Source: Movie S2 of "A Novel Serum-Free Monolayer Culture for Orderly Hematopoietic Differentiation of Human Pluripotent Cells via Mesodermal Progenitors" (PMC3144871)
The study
The authors grow human embryonic stem (ES) and induced pluripotent stem (iPS) cells as flat colonies on Matrigel-coated plastic, without serum or animal stromal cells, and change the added cytokines in steps to test differentiation towards blood. Day 0 is the switch from maintenance medium; BMP4 is given on days 0–4, VEGF and SCF on days 4–6, and a hematopoietic cytokine cocktail from day 6.

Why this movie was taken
It follows a single colony through the last step, day 6 to day 25, after the hematopoietic cytokines are added. The cell line and exact cocktail are not stated for this movie. It is a single grey transmitted-light view (probably phase contrast) with no fluorescent marker. A title card reads "Supplemental Movie 2 (Day6-25)". Pictures were taken every 8 min on a Biostation IM; the file may not keep every picture and many frames are repeats. In the protocol, medium is changed every 5 days. No scale is given.

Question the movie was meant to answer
How does the colony's morphology change during this period, and do blood-like cells appear, and if so when and where?

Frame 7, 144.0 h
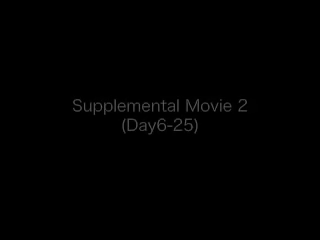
The system is a human pluripotent stem cell colony (ES or iPS; the line is not stated) that is being pushed toward blood on Matrigel, with no serum or stromal cells to supply hidden signals. In the embryo, and in other pluripotent cultures, BMP4 drives cells from an epithelial, pluripotent state into primitive streak-like cells and then mesoderm. VEGF, acting through KDR, favours mesoderm with endothelial and blood potential, while SCF supports KIT-bearing progenitors. Blood cells can then arise from hemogenic endothelium: flat, adherent cells turn on RUNX1, loosen their junctions, round up and detach. Hematopoietic cytokines mainly keep such progenitors alive, dividing and maturing.

The experiment asks whether one colony, after BMP4 and then VEGF plus SCF, can complete that last step from day 6 to day 25. Round, refractile, loosely attached cells that multiply beside an adherent layer would suggest blood. Without a marker, though, rounded dividing or dying cells can look alike, so persistence, motility and increasing number will matter.

The frame is only the title card, "Day6-25", so no cell is visible yet. By protocol the colony should now be entering the cytokine cocktail, probably as a mix of mesodermal and vascular-type cells, but its actual state remains to be seen.

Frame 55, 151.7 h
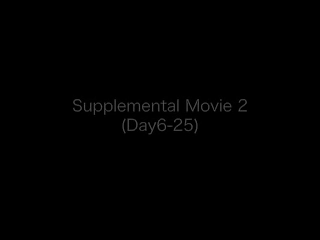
The colony is still out of sight, so this interval tells us nothing about how its cells respond to the hematopoietic cytokines: only the title card fades in and out. The hours assigned to the card come from frame counting, so they probably do not represent culture time, and the first image of cells may lie close to day 6 even though its label will read later.

What to look for when the colony appears is its starting state. In other pluripotent cultures at this stage, mesodermal and endothelial cells have usually spread from a thicker colony centre, and few or no free round cells are present. If this colony starts that way, any round cells that accumulate later can be judged against a clean baseline; if round cells are already there, dead or loosely attached cells left from the earlier steps would have to be considered first.

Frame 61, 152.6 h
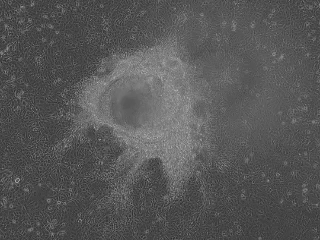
The colony enters the hematopoietic step already organised into a thick core and an apron that has probably been pulling inward. A smooth, rounded mound, darkest where it is probably deepest, is ringed by dense adherent cells, and tongues of that apron reach across the Matrigel with bare-looking gaps between them. In the paper's day 0–6 movie, whose last image matches this colony closely, cells first spread into a wide skirt and then draw toward the mound during the last day or so. The tongues may therefore be partly anchors left by a contracting mesodermal layer, and not only fresh outward migration. The mound could be solid, multilayered tissue or a fluid-filled dome; one view cannot decide.

The baseline is not clean. Small, roundish bright bodies are already scattered far from the colony, with no obvious clustering at its margin, and they are present in the earlier movie's last day too. They are more likely dead or loosely attached cells left from earlier steps than newly made blood. The picture is faint and grainy, so fine cell borders cannot be judged. Blood formation would need many new round cells arising on or beside the outgrowth.

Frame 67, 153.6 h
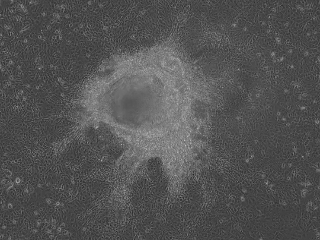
The colony keeps the same architecture over this interval. The packed mound still sits within its apron, and the same tongues of adherent cells border the same bare gaps, with no clear advance or retraction. One hour is too short to show that the outgrowth is mechanically stable; it only means that any pull, migration or division is slower than can be resolved here.

Several of the scattered round bodies keep nearly the same positions while others shift or cannot be matched, so some are probably settled or weakly attached and others loose. More of them show beside the colony only because a haze there has cleared, so this is not new cell production. They still do not gather along the apron, as cells budding from a hemogenic layer would be expected to, and there is no sign yet of blood emergence.

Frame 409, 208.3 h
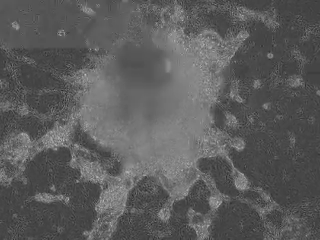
The colony is thickening at its centre while its outgrowth reorganises from a loose apron into cords. The central mass spreads across much of the former apron and loses its crisp outline, as expected if cells divide and pile up, or if a fluid-filled dome swells out of focus. Its darkest, probably deepest part shifts gradually off-centre over about thirty hours; it also lengthens to roughly 1.7 times its width by 190 h, then broadens and rounds up again by about 206 h. Around it, diffuse tongues condense into branching strands with thick nodes and thin bridges, leaving smooth-edged bare gaps. Cord shape is well established midway through the interval, then refined more slowly. Actomyosin traction and stronger cell-cell adhesion probably drive this. Endothelial cells make similar networks on Matrigel, but contracting mesenchyme could too.

Most small scattered bodies have gone by the middle of the interval, perhaps by detachment or medium exchange, which gives a cleaner baseline. The compact bodies beside the colony partly come from shortening, breaking strands, and no multiplying population of free round cells suggests blood yet.

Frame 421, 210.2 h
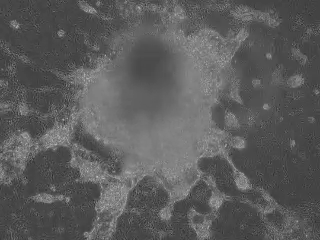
The colony holds its corded architecture over this short interval. The thick nodes, thin bridges and smooth-edged gaps stay in register, so the strands are probably near mechanical balance, with contractile pull matched by adhesion to Matrigel and to neighbouring cells. The core's darkest part also keeps its place and its rounded form, so its earlier shift has come to rest for now.

Contrast fails across the whole field for less than about two hours near 209.4 h and is returning by the end, which blurs the core and the outlines of some clumps. Because cords and free bodies reappear in the same places, this reflects the imaging or handling of the dish and not a tissue response. A medium exchange is possible but is not shown.

Most of the small round bodies outside the network keep their places without multiplying. They are therefore probably settled or weakly attached cells, and nothing yet shows blood cells being released from the cords or core.

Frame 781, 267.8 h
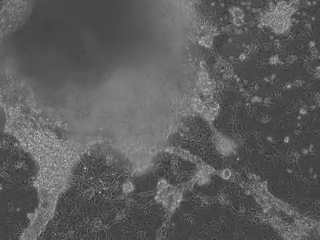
The colony's core is now growing in bulk. The darkest, probably thickest part enlarges steadily, and faster from about mid-interval, until it fills much of the mound. From about 225 h, strands and detached bodies also move apart together by roughly a third, gradually and in all directions, while isolated round bodies do not enlarge. This looks less like a change in image scale than like the adherent layer or the Matrigel being pushed outward, and the core outgrows it. Proliferation and piling up, or fluid swelling a sac-like dome, would both fit.

The slit between the core and its neighbouring cord narrows and fills in as the cord becomes a broad, continuous sheet, probably through cell spreading and new junctions. Fine, flattened processes become visible in gaps I called bare, from cells migrating in or from sharper focus.

Small round bodies become more numerous on one side of the colony, mainly in the second half, while nearby clumps enlarge into lobed clusters. This is the first plausible hint of blood-like cells, but shed or dying cells remain possible, and none is clearly seen budding from the adherent layer.

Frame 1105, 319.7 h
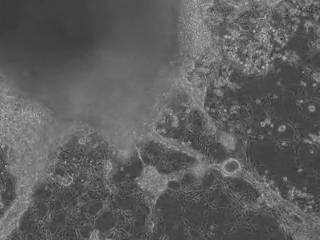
The colony now makes round, refractile cells in large numbers, the strongest sign so far of blood emergence. They begin as a loose arc beside the core's margin at about 280 h, then within roughly a day fill a dense, clustered patch that keeps expanding outward. Duller rounded bodies crowd the space between this patch and the core, as cells that are still attached might. Round bodies farther out increase far less, so local production and division explain the patch better than settling from the medium. Hemogenic cells in the thin adherent layer are probably rounding up, with cytokines supporting their expansion; individual budding is unresolved, and mass shedding of dying cells remains possible without a marker. The sparse bodies I took as a first hint at 267.8 h were weaker evidence than this patch.

The other cords release no comparable crowd, suggesting that competence is regional. At one cord junction, a small ring steadily enlarges to about twice its width, probably a cyst whose cells pump ions and draw in water. The flat cells beneath the cords open into rounded meshes, which could be vascular or stromal remodelling.

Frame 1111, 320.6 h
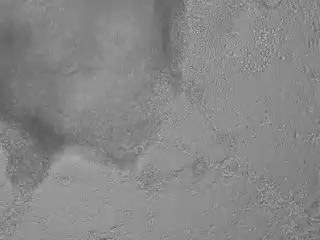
The colony probably did not change in this interval. Cords, core and round-cell patch all lose contrast together within less than an hour, far faster than tissue could remodel, so this is an imaging failure rather than cell loss. The cord junctions, the ring I read as a cyst and the clustered patch beside the core can still be traced in their former places, so the adherent scaffold is intact and the round cells have not been washed away or released en masse.

The flat cells' meshes beneath the cords fade almost completely, but thin cells give the weakest contrast, so their disappearance is not evidence of retraction or death. Likewise, the paler core with darker margins cannot be taken as thinning, or as support for a fluid-filled dome. The patch persists, which fits the earlier reading of local blood-cell production, but this interval adds no evidence of division, motility or budding.

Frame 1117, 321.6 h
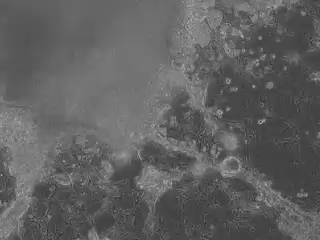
The colony has lost most of its loose round cells while keeping its adherent scaffold, which shows that those cells were only weakly held. As contrast returns, the cords, their junction and the cyst-like ring are back in place, but the crowded patch beside the core has thinned to scattered single, paired and small clustered round cells. Loss this abrupt, within about an hour, is too fast for death or differentiation. A medium change, done every five days in this protocol, probably washed them off and may also have caused the preceding contrast loss; the movie does not show the exchange itself.

Non-adherence fits blood cells, though dying cells would wash off too. Regrowth of the patch from the same margin would favour continued local production.

Beside the core, thin-walled, rounded sacs are now visible where the crowd lay, probably uncovered rather than newly formed. The flat cells' meshes have also reappeared, so their fading was not retraction.

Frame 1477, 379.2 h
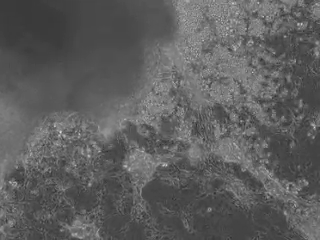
The colony rebuilds its crowd of loose round cells from the same core margin, supporting local, continuing production over a one-off shedding of dying cells. Scattered clusters there fill in to a tightly packed band about a day after the loss, the band widens fastest around mid-interval, then reaches the cords as a broad sheet with clustered outer edges. Retained progenitors probably divide under the cytokines while hemogenic cells add more; blood identity still lacks marker proof. The pocket between core and cords and a mound beneath the core also fill with small round cells, so competence is less restricted than I suggested at 319.7 h, though cells may drift in.

The adherent scaffold remodels too. The cord running from the core toward the junction blurs and ends short of it around mid-interval, while parallel, elongated cells line the gap, probably stroma aligned by tension. The cyst-like ring loses its clear lumen soon afterward and becomes a compact body, perhaps through leakage, collapse or cell filling.

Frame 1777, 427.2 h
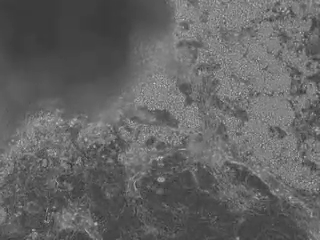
The colony's loose cells now expand from scattered clusters into an almost continuous carpet, the behaviour expected of progenitors dividing under hematopoietic cytokines. Clusters compact into smooth-edged lobes within about eight hours, then enlarge, merge and advance outward steadily, reaching the long cord by the end. These small, fairly uniform cells also pack the pocket beside the core. Such sustained, ordered growth weighs further against mass death, though lineage remains unproven.

Gaps open along the core margin from about mid-interval while the outer carpet keeps growing, so division within the carpet probably now contributes more than new release at the margin. Drift of cells outward could also leave those gaps.

Few round cells appear beyond the cord, whose edge sharpens into a smooth line, probably under tension; it may hold back settled cells. Aligned, elongated cells now bridge core and junction, probably as stroma. The dark core recedes behind a paler rim, through thinning, contraction or partial collapse of a dome.

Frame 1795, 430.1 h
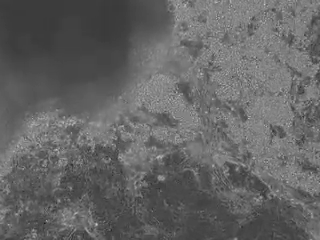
The colony's loose cells have reached a nearly packed carpet that rearranges locally but does not measurably expand in these few hours. The larger gaps along the core margin and between the lobes persist, while the thin seams between lobes shift, break up and partly reappear before looking faint at the end. That is what weakly adherent round cells would do if they jostle, crawl a little or divide in place. Closure of a seam is not secure, because the picture also loses fine grain there. The lasting gaps may sit over adherent cells or surfaces where round cells settle poorly, though this is a guess.

The adherent scaffold is steady: the aligned, probably stromal cells still bridge core and junction, the cord's smooth edge still borders the carpet, and the core keeps its paler rim. No wash-off or burst of release occurs, so the interval supports persistence of the blood-like population but adds nothing to its identity.

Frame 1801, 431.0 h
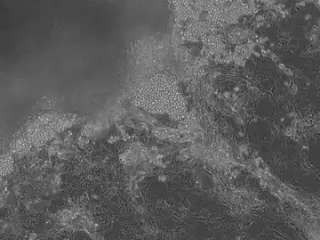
The colony abruptly loses most of its free-cell carpet, showing that these cells, though nearly packed, were held to the scaffold and to each other only weakly. Between core and cord the carpet is gone within about half an hour, leaving a few single and clustered round cells. Death or differentiation could not clear it so fast. The loss comes about 4.5 days after the previous one, close to the five-day feeding schedule, which strengthens my reading that medium changes wash the cells away.

Round cells survive selectively: they still crowd the pocket beside the core, the mound beneath it and the upper core margin. The pocket and mound have smooth outlines, so these cells may be sheltered in folds or thin-walled sacs, or more firmly attached. They could seed another regrowth.

The uncovered floor is not empty: flat, branched cells frame smooth, rounded spaces, probably as persistent stromal or vascular-type cells. The cord also stays attached. The core looks paler, but this coincides with an overall contrast change and does not establish thinning.

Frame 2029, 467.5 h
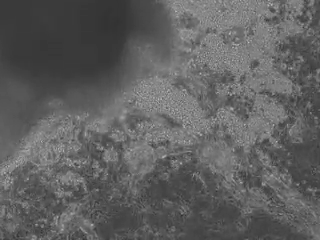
The colony rebuilds its loose-cell carpet for a second time after a wash-off, so production of these cells is evidently repeatable. The packed pocket beside the core swells toward the cord junction within about six hours, and the patch at the upper core margin slowly compacts into a smooth-edged mass by mid-interval, so the sheltered survivors are probably acting as reservoirs. In the last twelve hours or so, clusters spread over the exposed floor and merge into broad lobes.

That late filling looks too fast for the few cells left there to achieve by division alone. Cells probably also crawl, drift or settle in from the reservoirs and aggregate, so I gave division too much of the credit at 427.2 h. This persistent renewal fits cytokine-supported blood progenitors, still without marker proof.

The adherent cells' rounded spaces become covered or remodelled, and the cord broadens and frays, perhaps as tension relaxes. The core darkens again, so its paleness was not lasting thinning.

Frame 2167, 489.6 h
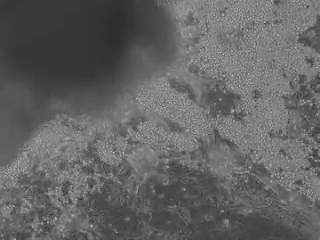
The colony's loose cells complete their second regrowth, merging from lobes into a nearly continuous carpet as expected of cytokine-supported progenitors that keep dividing. Most seams between lobes close within about ten hours. The carpet then advances more slowly outward and along the cord, covering much of the floor still exposed at the start. Its cells look small, round and fairly uniform, which fits blood progenitors better than debris, though lineage remains unproven.

Cells also redistribute. From about mid-interval, a clearing between the pocket and the carpet widens and darkens, leaving only a few single round cells, while the carpet grows beyond it. Gaps opened toward the core in the previous cycle too, so outward drift or crawling probably adds to division; poor adhesion there is another possibility.

Near the cord junction, scattered clusters condense into smooth-edged, packed compartments, probably confined by stromal folds or thin-walled sacs. Beyond the cord only sparse round cells appear, and the carpet again follows its edge, supporting its role as a barrier despite the earlier fraying.

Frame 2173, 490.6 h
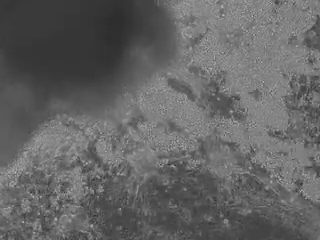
The colony keeps its loose-cell carpet and adherent scaffold over this hour, so the free cells shift locally without clear expansion or wash-off. The clearing beside the pocket stays open. Its outline changes, with its dark floor reaching a little further along the carpet on the core side while the opposite edge looks partly refilled, and at least two bright round cells remain within it. This is what weakly held cells would do if they jostle, crawl or drift at a border, although it is a small change.

The carpet's individual cells lose definition within about twenty minutes, which is image smoothing, so it cannot be read as fusion, spreading or death, and division cannot be judged here. The small isolated gap and the ragged outer openings persist, probably where settled cells are sparse or adhere poorly. The pocket, the core and the cord's fibrous border stay in register. The interval therefore supports persistence of the blood-like population but adds nothing about its identity.

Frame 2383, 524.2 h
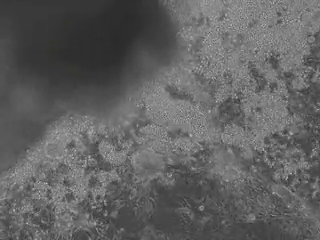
The colony loses its loose-cell carpet a third time, then largely rebuilds it within about thirty hours. The loss is immediate: within less than an hour of the interval's start, most round cells vanish between core and cord, again exposing flat, branched adherent cells. The packed pocket and the upper core margin keep theirs, as sheltered or better-attached reservoirs would; cells lying beneath adherent cells, as in cobblestone areas of stromal cultures (PMC8278708), would also resist washing. Only about 2.5 days separate this loss from the last, against 4.6 days between the first two, so an extra exchange or some other disturbance could have dislodged the cells.

The floor stays sparse for about fourteen hours, then round cells scatter across it, densest near the upper margin, cluster and merge. Covered floor rises from about a fifth to three-quarters in the last nineteen hours. That is probably too fast for the few remaining cells to achieve by division alone, so cells probably also crawl, drift or settle from the reservoirs, then multiply under the cytokines. Below the core, thinned clusters refill too.

A clearing persists beside the pocket, close to its former site, favouring poor local adhesion over outward drift. Repeated renewal supports blood progenitors, still without marker proof.

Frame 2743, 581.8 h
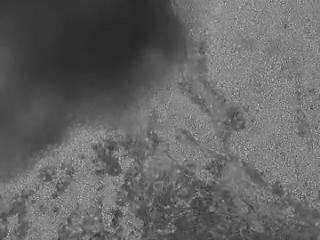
The colony's loose cells expand into their most continuous carpet so far, as expected if blood progenitors go on dividing under the cytokines with no wash-off to reset them. Most small gaps beyond the pocket close within about thirty hours. A larger outer gap holds until about two-thirds through the interval, then mostly fills. On the mound beneath the core, separate clusters merge more slowly into broad, packed lobes. With seeding already widespread, division probably drives much of this filling, although crawling and settling cannot be excluded.

Some sites still resist. The clearing beside the pocket shrinks but stays, a hooked gap on the mound persists, and a thin strip along the upper core margin stays sparse beside the dense carpet. Poor local adhesion or raised adherent tissue could explain this.

Small round cells also accumulate on the floor below the cord junction from about mid-interval, so the cord is at most a partial barrier, unless those cells arise there. Lineage remains unproven without a marker.

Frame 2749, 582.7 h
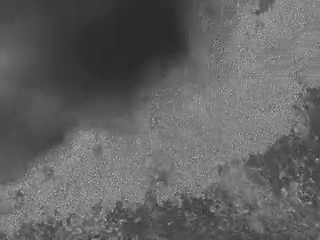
The colony's loose cells have been swept as a sheet rather than lost, showing that even the fullest carpet rests on the adherent layer with little grip. Within about fifty minutes, round cells vanish from the outer part of the carpet alongside the cord, exposing a dark floor with flat, fibrous cells and a few retained clusters, and they also thin from the mound's edge farthest from the core. Meanwhile they bury the clearing beside the pocket, the pocket's border, most gaps on the mound beneath the core and the previously open floor just below the cord junction. The sheet has therefore shifted toward the core. Division or crawling could not move so many cells so fast; fluid flow or tilting, perhaps during a medium change, probably pushed them. The pale tissue at the cord junction and the core stay roughly in place, so the scaffold is still attached.

Because the clearing can be covered at once, my explanation that cells adhere poorly there now looks weak. Drift from outside the view could likewise explain some rapid earlier refilling. The blurred interior of the carpet cannot be read as cell fusion. Weak adhesion fits blood progenitors but does not prove their identity.

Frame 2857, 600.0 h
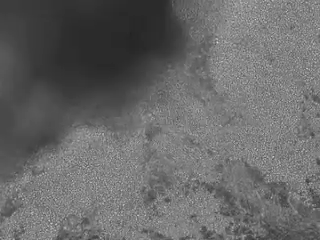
The colony's loose cells spread back over the floor exposed by the sweep, ending day 25 as a carpet covering most of the surface around the core. Ragged, clustered fronts advance quickly for about nine hours across the floor alongside the cord, on its carpet side, and below its junction, then fill the remaining gaps more slowly. That early pace is probably too fast for division alone, so crowded cells probably crawl, jostle and settle outward while also dividing.

The same cells thin out along the upper core margin and between the mound and pocket, where sparse strips reopen and persist. I dismissed site effects too readily at 582.7 h: flow can push cells over such sites, but they do not stay, probably because adherent tissue is raised there or grips poorly. The fibrous junction tissue likewise stays largely free of round cells.

Repeated, locally renewed, weakly adherent round cells make blood progenitors the best reading, but with no marker their identity remains unproven.

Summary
A human pluripotent stem cell colony, primed by BMP4 and then VEGF plus SCF, builds an adherent scaffold that comes to support many weakly attached round cells. From 152.6 to 210.2 h, a thick core and its apron reorganise into branching cords, probably through traction and cell-cell adhesion; the paper's day 0–6 movie, whose last image matches this colony, already shows the apron drawing inward. By 267.8 h the core has enlarged and the surrounding strands have spread apart by about a third. Round, refractile cells then appear beside its margin from roughly 280 h and form a dense patch by 319.7 h.

Most of these cells vanish abruptly by 321.6 h and regrow by 379.2 h. Further losses at 431.0 h and about 491 h are each followed by recovery, and by 583 h a sweep pushes the carpet toward the core. A contrast failure near 209 h and the first two losses are evenly spaced, about 4.6 days apart, which suits scheduled medium changes; the later two disturbances break the rhythm, and no exchange is shown. Retained cells probably reseed the floor by division, crawling and settling, perhaps joined by new cells from hemogenic endothelium. By 600.0 h round cells cover most of the surface around the core. Times are approximate because the title card is counted in them.

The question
The movie answers the morphology question clearly and the blood question partly. The compact colony with cords (152.6–210.2 h) becomes a large core on a fibrous adherent layer, largely covered by small round cells (489.6 and 600.0 h). Blood-like cells do appear, first as an arc beside the core margin by about day 12, then as a dense patch by 319.7 h. They later fill the pocket between core and cords, the mound beneath the core and the floor on both sides of the cord. Weak adhesion, uniform appearance and repeated regrowth (379.2, 489.6 and 524.2 h) favour blood progenitors over dying cells. So does the paper's close-up movie, where similar round cells change position and shape among adherent cells. Neither budding nor lineage is shown, and one colony cannot show how often this happens.

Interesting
1. Round cells persist in the pocket, the mound and the upper core margin when others are lost (431.0 h and about 491 h). These sites may be niches holding progenitors, or just sheltered folds. The close-up movie shows tightly packed, dark cells within the adherent layer, resembling the cobblestone areas that progenitors form beneath stromal cells (PMC8278708), so the retained cells may lie under that layer. I am fairly confident of the retention, less so of a niche. Lineage tracing, CD34/CD43/RUNX1 staining and colony assays of retained versus washed-off cells would test it.

2. The first dense patch forms beside the core, while other cords release no comparable crowd (319.7 h). The core may supply signals, or hemogenic endothelium may be regional. Confidence is moderate, because later spread blurs origins. A RUNX1 reporter with VE-cadherin imaging, plus removal of the core, would separate these.

3. A ring at a cord junction roughly doubles in width by 319.7 h, then loses its clear lumen before 379.2 h. It could be an epithelial or vascular cyst that fills, then collapses or is invaded by cells. Confidence is low from one ring in one plane. Confocal imaging of ZO-1 and VE-cadherin, with blockers of ion transport, would test this.

